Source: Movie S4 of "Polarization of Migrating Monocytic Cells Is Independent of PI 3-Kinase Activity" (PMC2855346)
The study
The authors use human monocytic THP-1 cells, stably transfected with the α2A-adrenoceptor, to study how receptors and downstream signalling behave while cells respond to a chemoattractant released from a micropipette.

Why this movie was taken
To follow receptor activation in living cells. The receptor carries YFP in its third intracellular loop and CFP at its C-terminus; agonist-induced activation changes its shape and lowers FRET between the two. Cells on poly-D-lysine/Matrigel-coated glass are exposed to the agonist UK 14'304 (1 µM in the movie caption; the related figure text says 300 nM). Confocal, 63×, 405 nm excitation, one frame per 4 s. Labelled views: FRET YFP (YFP emission, shown yellow), CFP (CFP emission), PHASE (DIC), and Ratio FRET (YFP/CFP emission, false colour). They seem to be shown full-frame one after another, so the sequence probably restarts at each label change. No clock or scale bar is visible in the two frames checked; pipette position and colour scale are not given.

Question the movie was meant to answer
How does receptor FRET behave over time and across the plasma membrane during exposure to the agonist source?

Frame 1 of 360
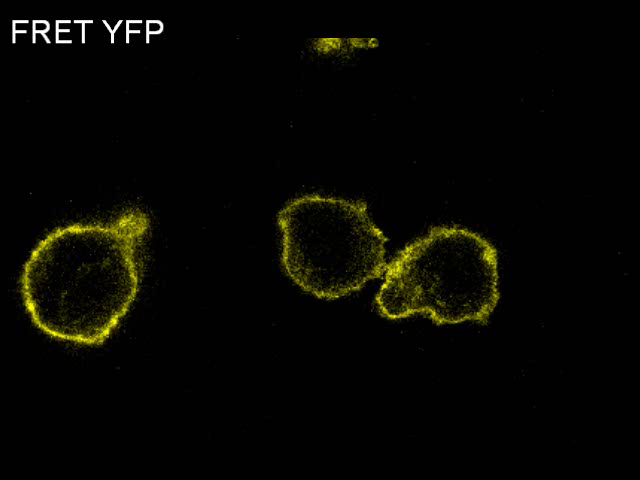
These THP-1 monocytic cells carry the α2A-adrenoceptor, a seven-helix receptor that couples to Gi, at their plasma membrane. When the agonist UK 14'304 binds, the helices rearrange and the receptor activates Gi; in chemotactic cells generally, signalling from released Gβγ leads to Rac activity, which builds actin at the front. PI3K is often active there too, but primary monocytes still polarise and migrate when it is blocked (PMC3355119). Here the receptor reports its own shape: CFP on the C-terminus passes energy to YFP in the third intracellular loop, and activation lowers that transfer. The experiment asks whether receptors facing the agonist source switch on more than those at the far side, or whether activation is even around the cell, and whether it lasts.

At the start, most of the receptor has reached the cell surface, since YFP emission traces a thin rim around each of three cells and the interior is nearly dark, with only faint signal that is probably receptor in internal membranes. The cells are mostly rounded and not clearly polarised, though the isolated cell bears one blunt protrusion and one of the touching pair has a lobe beside its neighbour. Brighter stretches of rim probably reflect folded or obliquely cut membrane holding more receptor. YFP alone cannot show activation; that needs the YFP/CFP ratio, and this frame does not reveal whether agonist has arrived.

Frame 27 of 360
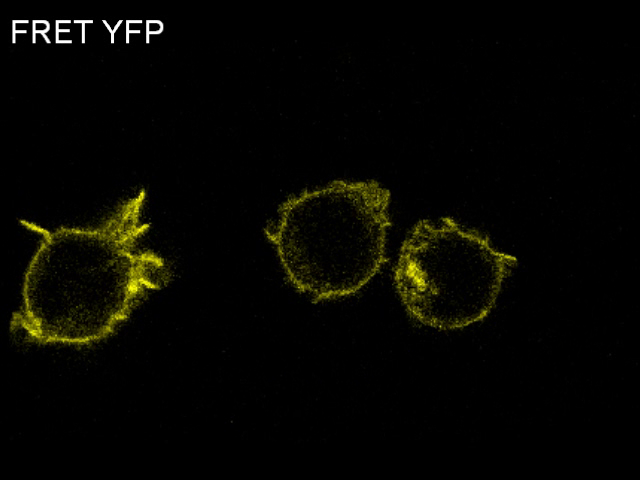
The cells have switched from near-rounded to actively protruding within about 44 s, the kind of rapid actin assembly that Gi signalling through Gβγ and Rac can drive in chemotactic cells. The first changes are modest: the right-hand cell of the pair draws in its lobe by frame 10, and the two cells then part. From about frame 18, the isolated cell turns its blunt protrusion into spikes and folds, and by frame 27 it has more along that flank plus outgrowths on other sides. The middle cell builds a ruffle at one corner, and its neighbour extends a spike on its far side. Protrusion is thus biased but not confined to one front. Agonist arrival is a likely trigger, though spontaneous ruffling is possible.

The receptor cluster inside the right-hand cell, clear from frame 8, is probably a Golgi or endosomal pool moving into the optical plane. The rims of all three cells dim by roughly 10–15%, gradually and from the first images on, which could mean FRET loss, bleaching or focus change; the ratio must decide.

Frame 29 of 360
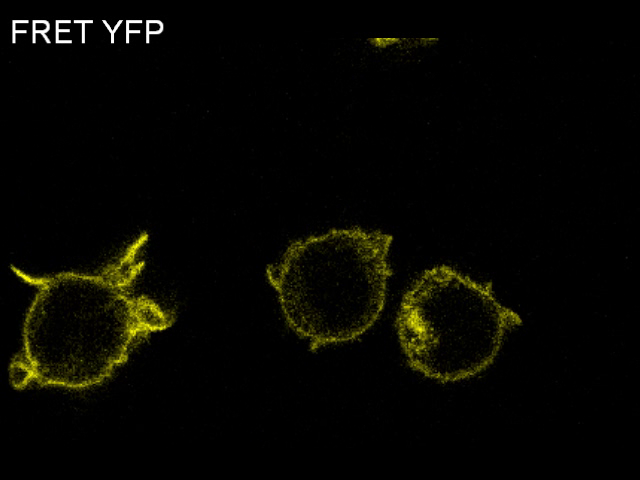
The cells hold their burst of folds with little real growth in 4 s, while their bodies stay round. On the isolated cell, two prongs on the flank facing the pair now meet at their tips as a receptor-lined loop, and the fold on the opposite lower side appears as a small ring with a dark centre. These changes come together with a jump of the whole field and sharper outlines, so a change of focal plane may account for much of the apparent closure. The loops may be curved actin-driven ruffles closing into cups, as in macropinocytosis, or hollow protrusions cut across by the optical section; one plane cannot tell whether fluid or cytoplasm fills them. The nearby large fold thins into clearer spikes. The middle cell's corner ruffle narrows to a point, while its neighbour's spike broadens at the base, so protrusion still lacks a single front.

All three cells shift together by the same distance and a fourth enters at the edge, so this is a moved field, not migration. The receptor pool inside the right-hand cell persists, and activation remains unreadable without the ratio.

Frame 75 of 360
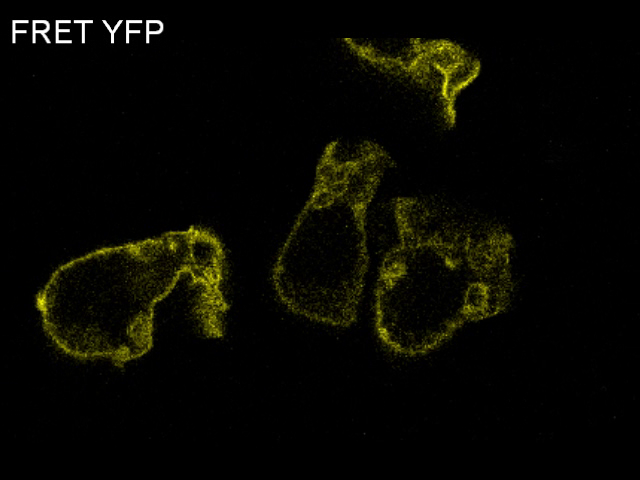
Over about 80 s the cells have polarised, each replacing scattered protrusions with a dominant ruffled front. Rac-driven actin at the front and Rho–myosin contraction at the rear probably reinforce this asymmetry. The middle cell commits first, its corner ruffle widening from frame 37 until its body tapers behind it. The isolated cell resorbs its rear ring by frame 44 and its curved rear spike by frame 60, while the prongs facing the pair merge into one thick arm that then bends. The right-hand cell follows last, losing its far-side spike by frame 52, then spreading a broad lamella after frame 60.

The three fronts lie on broadly similar sides and the fourth cell extends toward them, suggesting a source between them, though its position is unknown. Receptor-lined rings now sit behind several ruffles, and the isolated cell's loop seems to end up within its body, favouring macropinocytic cups. Receptor remains around the rears too; its activation stays unreadable from YFP alone.

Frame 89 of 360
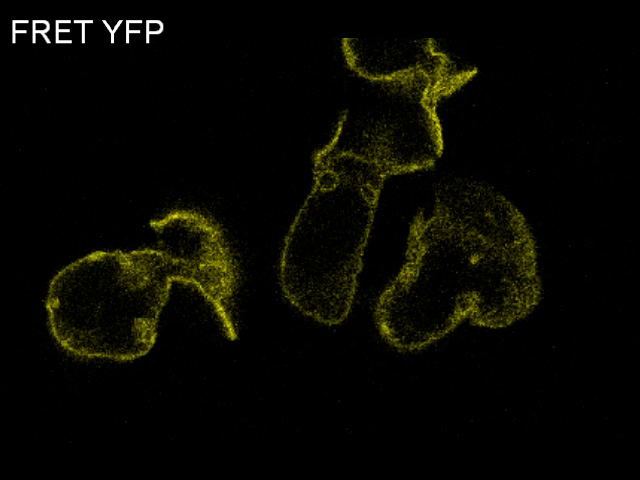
Over about 24 s the cells widen their fronts into thin lamellae while their rears barely advance, so protrusion is outpacing body movement. Branched actin assembly downstream of Rac probably drives this. The middle cell opens its compact ruffle into a fan, whose lower corner reaches the fourth cell's lengthening process by frames 87–89. The isolated cell rounds its body and spreads its bent arm into a crescent on a narrow neck. The right-hand cell pushes a broad sheet outward on its far side, while a smaller flap reaches the middle cell by frame 80, folds back from frame 84 and is largely lost by 89. Contact may have stopped that flap, or the dominant front may have outcompeted it.

The ring in the isolated cell's arm opens to the outside, so that one was a curved fold, not a sealed macropinosome, which weakens my earlier reading. The right-hand cell's ring shrinks into a notch, while rings persist at the middle cell's neck.

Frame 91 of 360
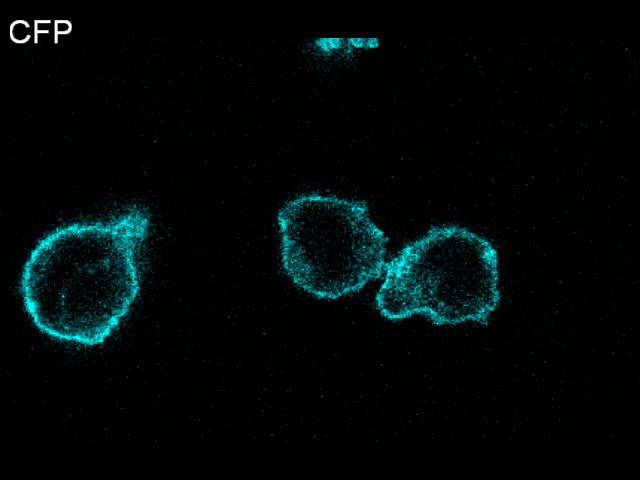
The cells did not retract; the recording has returned to its start, now through the receptor's CFP donor, and the shapes match the first YFP frame: the isolated cell with its blunt protrusion, the pair touching beside the lobe. The donor sits on the receptor's C-terminus, so it traces the same thin surface rims as YFP, as expected if both fluorophores ride on one intact receptor.

Receptor surrounds each cell before polarity appears, with brighter patches at the protrusion and lobe that probably reflect extra or obliquely cut membrane. The isolated cell's stronger rim most likely means more receptor, although lower FRET would also brighten CFP. The faint interior could be internal receptor or autofluorescence excited at 405 nm.

Activation should now raise CFP where YFP fell, whereas focus loss would dim both. The fourth cell already shows at the edge, so the later field shift revealed more of it rather than bringing in a newcomer.

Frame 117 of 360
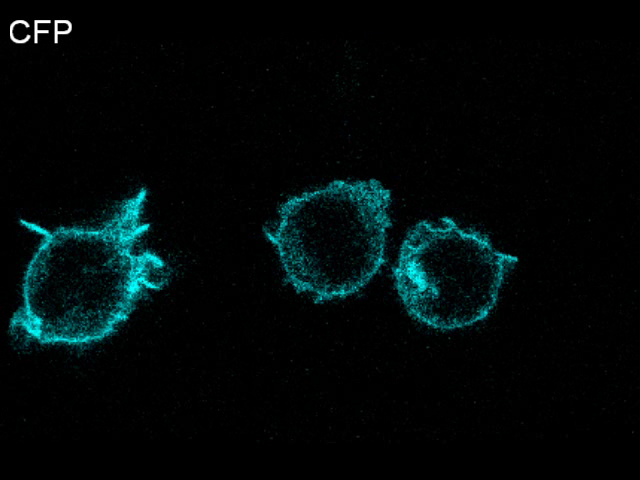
This is the same burst of protrusion now reported by the donor, and actin assembly remains the probable force behind it. The right-hand cell first draws in its lobe, which is nearly gone by frame 100, then raises a far-side point from frames 104–108 that becomes a spike by 117. The middle cell's corner sharpens at 104 and broadens into a ruffle by 113, while the isolated cell's spikes multiply after 108. These staggered starts suit either agonist spreading or each cell crossing its own threshold.

The right-hand cell's internal cluster carries CFP as well as YFP, supporting a pool of intact receptor. It lies beneath the side that rounded up, so reshaping may have carried it into the plane.

Rim CFP ends within a few percent of its starting level while YFP fell by 10–15%. Focus loss would dim both, so it is not the main cause of the YFP dimming; bleaching of YFP, or a FRET loss whose CFP rise is cancelled by CFP bleaching, fits better.

The fourth cell's visible edge largely disappears after frame 100, before the field shift, so it withdrew or left the plane.

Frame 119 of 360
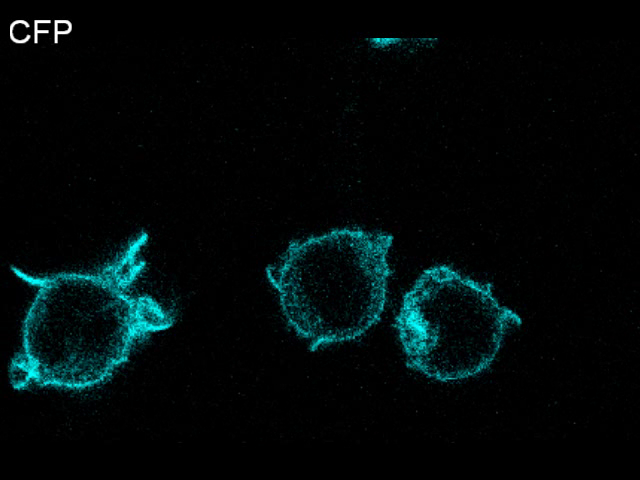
The cells keep their receptor-bearing membrane folded while their bodies stay round, with little new growth in 4 s. On the isolated cell, the flank prongs facing the pair now join into a loop, and the opposite lower fold becomes a ring. The middle cell's corner ruffle narrows, a small flap appears on its lower side, and its neighbour's far-side spike thickens and bends. CFP supports intact receptor lining these folds, but cannot show whether the loops are sealed.

The folds sharpen just as the whole field jumps, here as in the YFP view, so a change of focal plane probably explains much of the apparent loop closure. The fourth cell reappears at the edge; allowing for the jump, its visible border lies farther away than at the start, which favours withdrawal over simple focus loss.

The bright folds probably hold stacked membrane, so they are not evidence of local activation, and the rims show no clear, shared CFP rise.

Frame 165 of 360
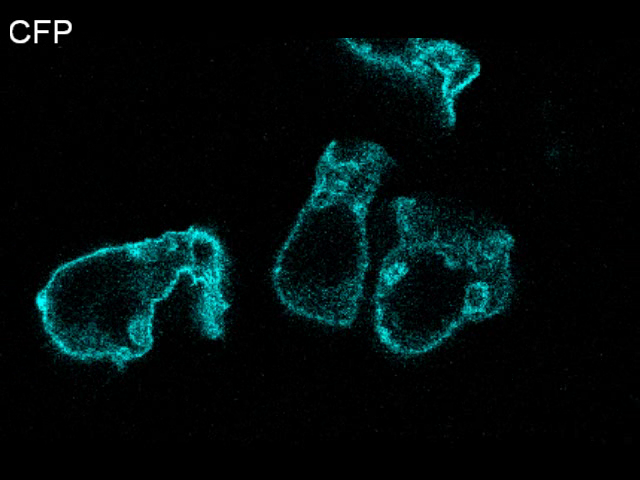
The cells turn competing protrusions into dominant fronts, probably because Rac-driven actin reinforces the strongest site while Rho–myosin contraction tidies the rear. The isolated cell shrinks its rear ring by frame 134, fuses its flank prongs into an arm by 142 and collapses its rear spike into a knob by 150; only then does the arm bend. The middle cell resorbs a hooked rear process after 134 as its ruffle lengthens and its body tapers.

The right-hand cell's broad lamella has two origins, refining my earlier account: after losing its first far-side spike by 142, the cell raises a new far-side fold by 150, which joins the flap beside its neighbour by 165.

A receptor-lined ring stays in the isolated cell's body beside the arm, so it is separate from the arm's open fold and could be an internalised vesicle or a deep cup. The right-hand cell's receptor pool compacts by 142. CFP still shows no clear rise in the rims as the fronts form.

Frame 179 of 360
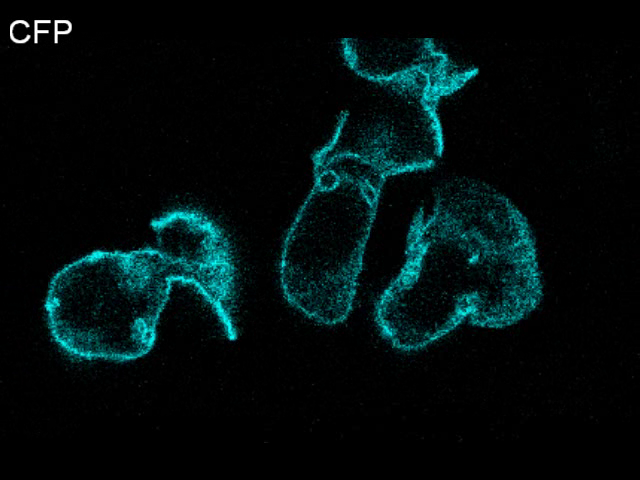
Protrusion outpaces body movement again, as expected if Rac-driven branched actin spreads thin sheets faster than myosin pulls the rears forward. The donor now gives the order of events at the contacts. The right-hand cell's flap touches the middle cell by frame 170, splits into two leaves by 174 and shrinks to a narrow fold by 179, while its far-side lamella keeps widening. Contact repulsion or competition for actin machinery could explain this. The middle cell's fan meets the fourth cell's lengthening process by 179, with no withdrawal yet.

The isolated cell opens its arm's ring into a crescent after 172, confirming a curved fold. The separate ring in its body persists but abuts the rim, so it may still be a deep cup. Of the middle cell's two neck rings, one stays round and the other flattens into a slit, suggesting folds or compartments with different fates.

Receptor lines both rears and fronts, and its even haze across the lamellae probably reflects membrane lying nearly flat in the plane. CFP still shows no shared rise.

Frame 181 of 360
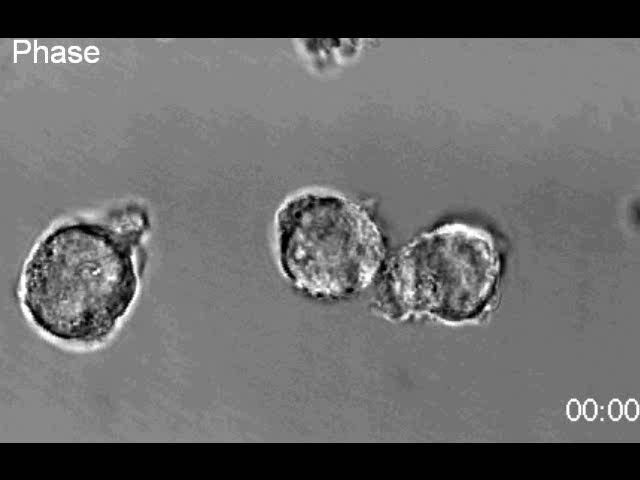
The cells have not rounded up again. The sequence restarts in transmitted light at clock 00:00, and the isolated cell's knob, the touching pair and the fourth cell's edge match the starting receptor images. Contrast now comes from cell thickness and refractive index, so it says nothing about receptor activation, but it shows that the dark interiors in the CFP view are packed with granular cytoplasm and organelles. The receptor is therefore concentrated at the surface of full, thick cells.

The isolated cell's protrusion has a rough, folded texture rather than the smooth dome of a bleb, which favours an actin-rich ruffle. The right-hand cell's lobe holds granular material and has a ragged margin, with small folds continuing along its lower side, and the middle cell bears a short spike. Some surface activity thus precedes the main burst, so agonist may amplify existing ruffling rather than start it. A dark, blurred object at the far edge could be the pipette, debris or another cell.

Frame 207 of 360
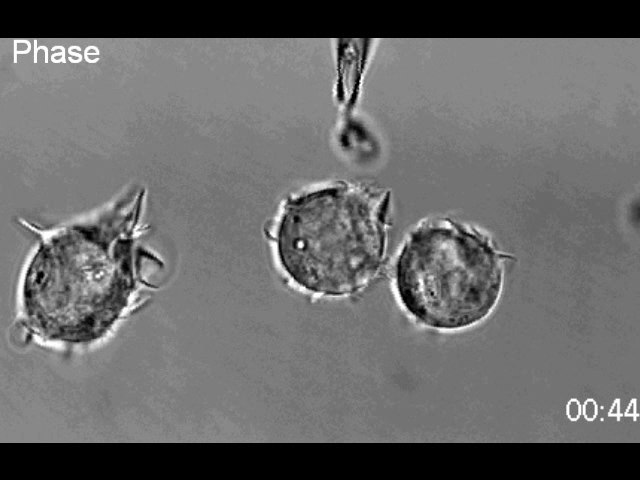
The agonist source has come into view, and the cells answer with widespread actin-driven protrusion, probably through Gi, Gβγ and Rac. A micropipette carrying a rounded blob at its tip first appears beside the middle cell at 00:20, having been absent at 00:16. The middle cell's small pre-existing spike becomes a ruffle on the flank nearest the tip, then raises a stiff-looking wedge by 00:36–00:44. The more distant isolated cell bursts into spikes after 00:28, including on its far side, so agonist probably stimulates the whole surface before one front wins. Faint moving edges in the medium near it at 00:20–00:32 could be flow set up by the pipette.

The right-hand cell was already separating and reshaping its lobe at 00:12, before the tip was visible, so that step may be spontaneous, or agonist may have leaked from the approaching pipette.

The main burst takes only about 24 s after the tip appears. The fixed dark object at the far edge is not the pipette, and the fourth cell vanished as the pipette entered, so displacement now rivals withdrawal.

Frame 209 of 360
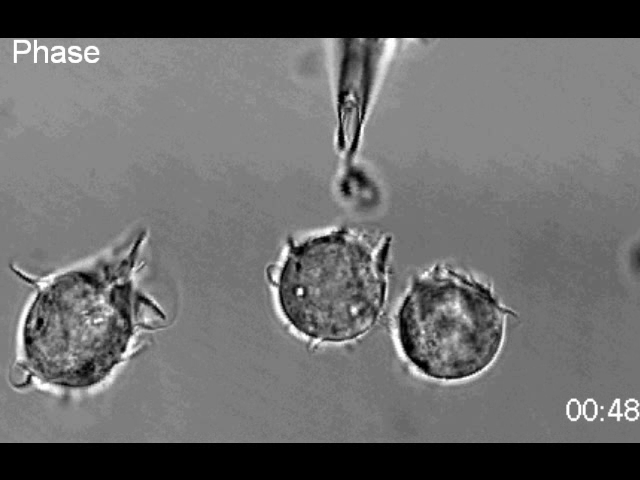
The cells hold their protrusive state, with little new growth in 4 s. Pipette and cells shift together and the tip stays at nearly the same distance from the middle cell, so the agonist source keeps its position relative to the cells over this step.

Transmitted light clarifies the isolated cell's receptor-lined loop. A faint curved edge reaches beyond the flank prongs and continues from the lower one, so the prongs are probably thickened ribs or folds of a very thin membrane veil, likely spread by Rac-driven actin. The ring on the opposite lower side encloses clear, granule-free material, which suits a thin fold or a small bleb. Both structures were already present as blurred outlines at 00:44, so their sudden closure in the receptor views was largely a focus change, not remodelling.

The right-hand cell's far-side spike bends slightly, and the middle cell keeps its wedge near the tip alongside spikes elsewhere, so no single front has won yet.

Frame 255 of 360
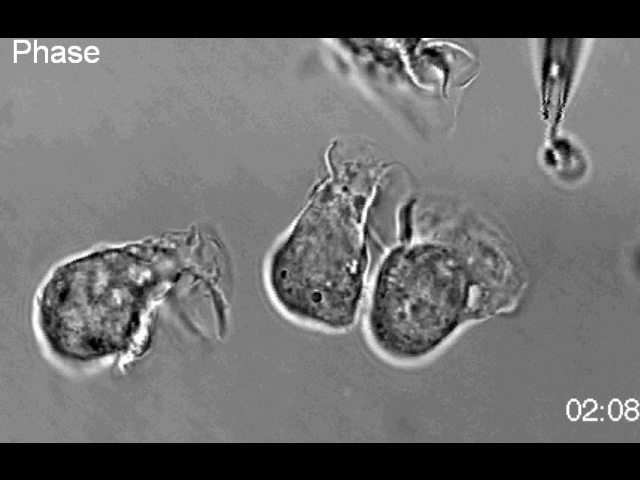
The cells polarise and steer toward the agonist source, probably because Gi–Gβγ signalling biases Rac-driven actin assembly toward the side with more ligand. The source itself moves: the pipette stays beside the middle cell until about 00:56, then crosses the pair to the right-hand cell's far side by 01:20. The middle cell gathers its ruffle at the corner facing the passing tip by 01:12, tapers by 01:28, then extends roughly where the tip had been, suggesting front memory. The right-hand cell first ruffles beside its neighbour, on the side where the tip then stood, but from about 01:20, as the tip arrives, it raises a new far-side fold that becomes a broad lamella toward it, apparently a real reorientation. The isolated cell resorbs its rear ring and spike, then bends its arm after 01:40. The fourth cell fans out too.

Granules stay largely out of the lamellae, as expected for actin-dense sheets. Round, clear compartments in the middle cell's neck at 01:28–01:40 suit fluid-filled cups or vacuoles. The whole change takes 80 s.

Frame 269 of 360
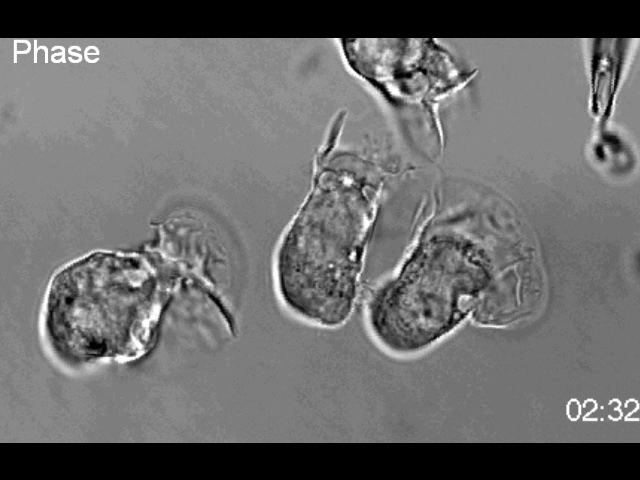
The cells flatten their fronts into wide, thin sheets while their rears barely advance, so probable Rac-driven actin growth still outruns traction and rear contraction. The right-hand cell spreads a smooth-edged fan toward the retreating pipette, elongates its body behind it, and from 02:20–02:24 raises straight folds within the sheet, probably dorsal ruffles. The isolated cell, farthest from the tip, spreads a similar crescent, so even distant cells keep their fronts on the pipette-facing side.

The middle cell pushes a barely visible veil into the gap beside the right-hand cell and lengthens a stiff rib at its other corner. Its veil reaches the right-hand cell's folds by about 02:24 and nears or meets the fourth cell's advancing process by 02:28–02:32. Because the right-hand cell's flap persists here as folds bordering a faint veil, my earlier reading of contact-driven retraction looks weaker.

Round, clear compartments sharpen in the middle cell's neck, which favours vacuoles or macropinosomes, though focus contributes. All this takes 24 s.

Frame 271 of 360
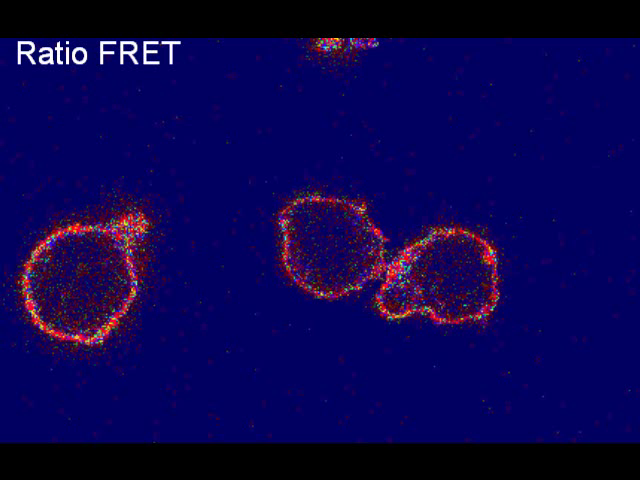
The receptor now reports its own conformation: the sequence has restarted at the round-cell stage, about 20 s before the pipette came into view, so this YFP/CFP ratio is probably the near-resting baseline. All three cells carry a broadly similar mix of ratio values around their rims, with no side consistently different, so no receptor activation gradient is evident before the cells polarise. Strong pixel-to-pixel scatter could hide a small one, and without a colour scale I cannot give absolute FRET.

The isolated cell's protrusion and the pair's contact and lobe show mixed values, without a clear, uniform shift away from the rims. Their receptor brightness therefore probably reflects more membrane, and the isolated cell's stronger CFP rim now looks more like higher expression than lower FRET. The ratio is lower inside the cells than in the rims, probably because cytoplasmic autofluorescence adds to the CFP channel, so membrane lying against a thick cell body may read slightly low. If agonist activates the receptor, this ratio should fall, either all round or first on the source-facing side.

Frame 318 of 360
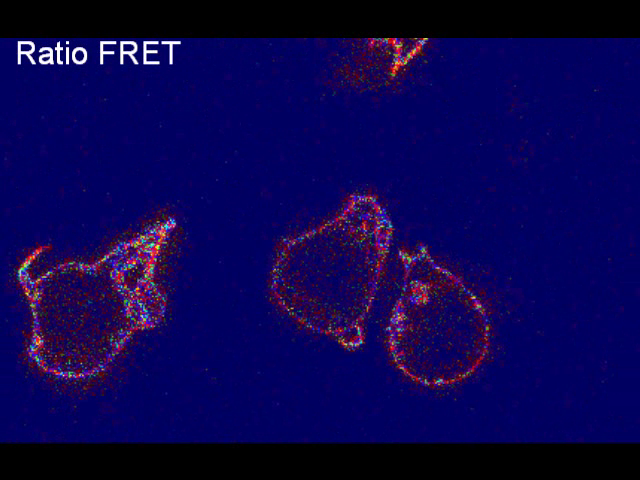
The receptor's YFP/CFP ratio falls around the whole of each cell, but steadily, so only part of this fall, if any, can be read as receptor activation. The decline begins with the first images, reaching about 5–13% by 20 s when the pipette comes into view, and continues to roughly 20% by 80 s. The isolated and middle cells show no sharp drop at the pipette's arrival. The right-hand cell falls fastest, by about 16–22% at 44 s against 10–13% in the others, which could include some FRET loss. YFP dims while CFP stays level, so YFP bleaching, to which YFP is prone (PMC5607329), probably contributes heavily. Tests of similar α2A sensors with a full agonist gave FRET changes of no more than 5% (PMC6123785), too little for the whole fall. Agonist leaking before the tip was visible could also blur the onset.

Protrusions multiply and then sort into fronts without any cell showing a consistently lower ratio on its pipette-facing side, so polarity probably arises downstream of the receptor, though a shallow gradient could be hidden. The isolated cell's front even stays a few percent higher. Its rear spike stays about 10–20% above the adjoining rim, probably because it stands clear of the cell body's haze.

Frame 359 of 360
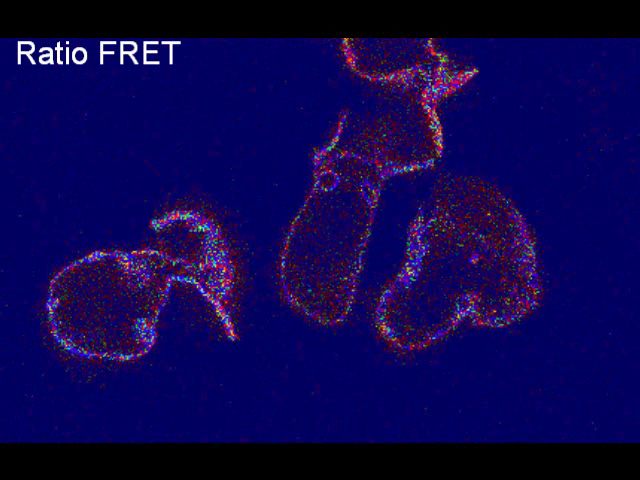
The ratio keeps falling at a similar pace while the cells build polarised fronts, rather than settling at an activated level. From about 80 to 150 s it drops by another 14% in the isolated cell and 17% in the pair, to about 30% below the start, with no recovery. CFP stays level as YFP dims, which again suggests heavy bleaching, so a sustained active conformation is possible but not shown.

No front carries a lower ratio than its rear. The middle cell's are about equal and the right-hand cell's differ by only about 4%, as the middle cell lengthens and the right-hand cell spreads its fan after frame 332. The isolated cell's pipette-facing rim ends about 12% higher than its rear, the opposite of stronger activation at the front; less-bleached membrane or less haze from the cell body could explain it. Direction thus seems more likely to be set downstream, at the level of G-protein or Rac signalling, although sparse signal in thin lamellae could hide a shallow gradient.

The isolated cell's rear spike takes on the surrounding ratio as it collapses by frame 327. The fourth cell stays higher, at about 0.65 against 0.51–0.56 in the others; much of it lay outside the scanned field earlier, so less bleaching is a likely reason. Receptor still lines the surface, so extensive internalisation is not evident.

